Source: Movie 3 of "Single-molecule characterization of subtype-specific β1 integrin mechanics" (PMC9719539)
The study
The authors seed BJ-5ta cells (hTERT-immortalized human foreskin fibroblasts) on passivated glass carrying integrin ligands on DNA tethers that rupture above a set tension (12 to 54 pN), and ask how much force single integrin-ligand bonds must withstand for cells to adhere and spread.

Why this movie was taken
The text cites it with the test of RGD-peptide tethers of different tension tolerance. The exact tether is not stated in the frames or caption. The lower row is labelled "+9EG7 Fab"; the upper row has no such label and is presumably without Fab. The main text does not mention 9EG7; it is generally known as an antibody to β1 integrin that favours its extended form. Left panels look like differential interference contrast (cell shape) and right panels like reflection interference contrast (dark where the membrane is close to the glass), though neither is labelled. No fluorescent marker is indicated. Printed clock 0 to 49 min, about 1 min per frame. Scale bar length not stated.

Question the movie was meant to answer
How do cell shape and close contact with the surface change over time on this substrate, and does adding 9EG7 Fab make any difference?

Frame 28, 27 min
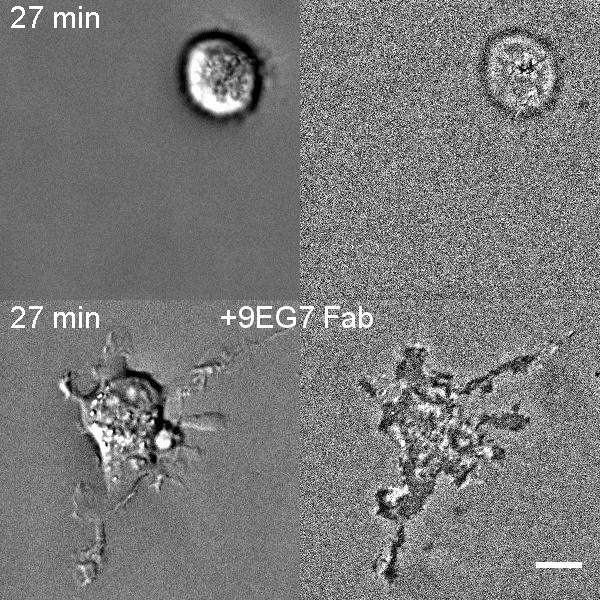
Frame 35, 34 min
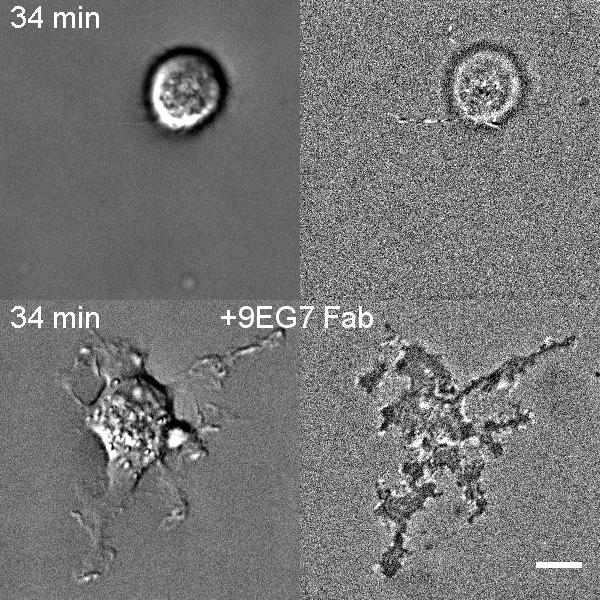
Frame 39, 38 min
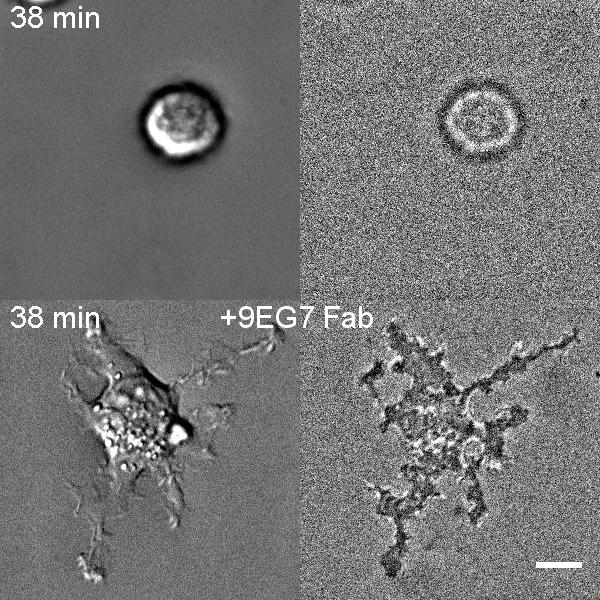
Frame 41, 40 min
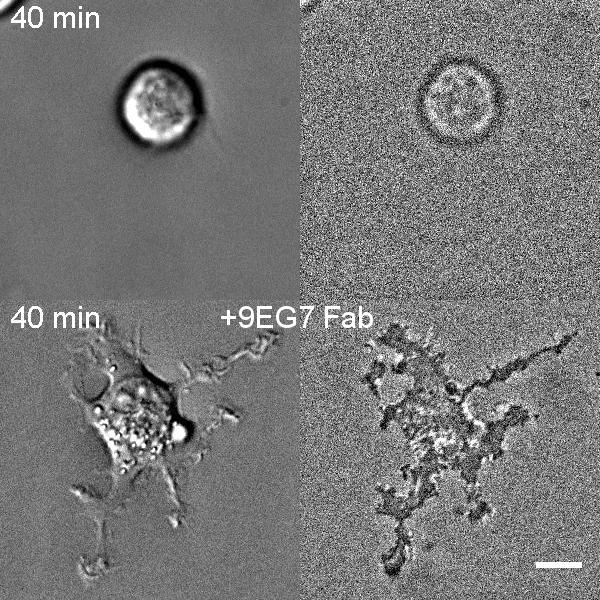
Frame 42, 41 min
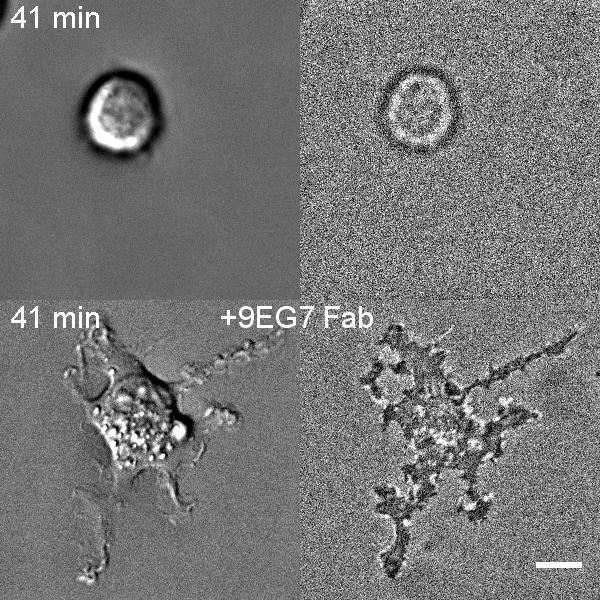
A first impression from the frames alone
A drifting speck reveals a slow current that the cell first resists and then follows. Frames: a faint speck enters at 29 min and drifts across the field until 34 min, roughly a third of a cell width per minute. From 29 to 32 min it moves about one cell width while the cell stays almost in place. From 33 to 34 min the speck and the cell take nearly the same step in the same direction. By 35 min the spots under the cell's centre are gone, and its later net travel follows roughly that direction. Fixed specks on the glass rule out stage drift. Inference: weak integrin bonds or membrane tethers held the cell against a mild current and then failed, so the speck acts as an accidental flow gauge. The notes left flow and loss of grip as rival explanations; this suggests both act together. Limits: there is one speck, its height is unknown, and the match in step covers one interval.

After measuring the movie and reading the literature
Drifting speck does not explain cell's release
One round cell that had sat almost still for about 25 minutes began to wander as a speck of debris drifted by, but the speck's speed implies a current far too weak to tear bonds, only one of six speck-and-cell comparisons around the release really matches, and why the cell let go remains unknown.

What the claim needs first: flow at the cell's own height and the state of its bonds. Neither can be measured in this movie, so the cause of release is untested.

The speck is real, crosses the upper DIC field from clock 29 to 34 min, and a fixed mark rules out a stage jump. The cell stayed nearly still over 29-32 min while the speck went about one cell width. The steps at 33-34 min match closely, but that is 1 of 5 intervals. At 32-33 min, when the cell starts to move left, the speck moves right; at 34-35 min the cell steps back. A match this close has p = 0.058, chosen afterwards.

The cell did not start resisting when the speck came. A change-point search finds one quiet phase, from 6 to 32 min (p = 0.0025 by shuffling with the same search). Median steps are 1.7 µm/min from 8 to 32 min and 5.9 afterwards. This is one cell and one release.

Could a current have torn it off? If flow at the cell equalled the speck's 0.1 µm/s, drag would be 0.01-0.03 pN, hundreds of times below the 12 pN tether and the 20-50 pN ruptures measured on monocytes. The assumed viscosity, radius and scale cannot close that gap. A weak current may still bias a free cell: the speck's path is straighter than Brownian (p about 0.01, post hoc), a cropped edge cell also moves left over 36-41 min, and net directions agree within 13°. Against this, step size alone fits diffusion of a particle about 3 µm across, and the neighbour and main cell moved opposite ways in x over 8-14 min.

Two other explanations were tested and weakened. Central RICM spots go with low motion in this cell (Spearman -0.45), but remain after it starts to move, and the neighbour was slow without them. The paper's immobilised cells show dark central contact even on the control surface. Filaments lie on the side the cell moves to at 31-33 min, but overall the next step is toward them in 7 of 11 frames, p = 0.46.

The paper cites this movie for cells staying round and reports abortive rupture on weak RGD tethers. I found no mention of a current or of hold and release. Shear on tension-gauge surfaces is already done under calibrated flow (PMC9497066). The flow-gauge claim is not supported; one unexplained hold-and-release episode remains.

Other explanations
(a) Current breaks the bonds, as claimed (about 5%). For: 1 of 5 intervals matches closely; timing overlaps. Against: drag about 0.02 pN; opposite x motion at 32-33; cell already held before the speck came; local flow never measured. (b) Slow drift moves a free cell but does not release it (about 50% that drift existed; compatible with the best reading). For: speck path straighter than Brownian (p = 0.014, or 0.009-0.016 conditioned on entry and exit, post hoc); the cut line of the top-edge cell shifts 73 px left over 36-41 min against 77 px for the main cell; net direction within 13°. Against: one speck; edge cell cropped and individual steps differ; main cell moved up and right at 0-8 min; neighbour and main cell moved in opposite x directions over 8-14 min, step correlation 0.15, weak evidence because the main cell was then held. (c) Speck only Brownian (about 25%). For: step size fits a particle about 3 µm across. Against: straightness above. (d) Filament pulling (about 15%). For: filaments seen at 31-34 min on the side the cell moves to; next step toward them at 31, 32, 33. Against: 7 of 11 overall, p = 0.46; at 34, with the clearest leftward filament, the cell stepped away (cosine -1.0). (e) Stage jump: excluded. (f) Segmentation error: unlikely; two methods agree on the 33-34 step.

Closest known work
Nearest: PMC9719539 (source, opened): unspread cells and abortive, RGD-dependent rupture on weak tethers; it does not track them. PMC9497066 (passages opened): neutrophils on 12/33/54 pN TGT under calibrated shear, 0.1-8 dyn/cm²; the flow-loading idea is already done there, with real force control. PMC5491521 (passages opened): bacteria on reversibly binding tethers, confined Brownian motion; same logic, different organism and time scale. PMC3656870 (passages opened): monocyte ruptures of about 20-50 pN; force scale only. PMC11894259 (abstract only): αvβ3-fibronectin beads under shear. What is left as new: one hold-and-release episode in one unspread fibroblast, cause unknown.

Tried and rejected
Stage drift: rejected. Filament direction against next step: 7 of 11, p = 0.46, so pulling is not supported; the first draft's 45% is lowered to 15%. Spot contrast as a marker of holding: correlates in the main cell but fails in the neighbour. Speck height from RICM: no signal, inconclusive. Other free tracers in the main movie: none except a weak 5 MAD peak at 34 min. Speck search in other movies: unusable. Brownian nulls: p 0.009-0.016, post hoc. Neighbour as drift gauge: usable only 8-14 min. Registration of fiducials errored, replaced by peak tracking. Searches on convection and cell Brownian motion: nothing relevant.

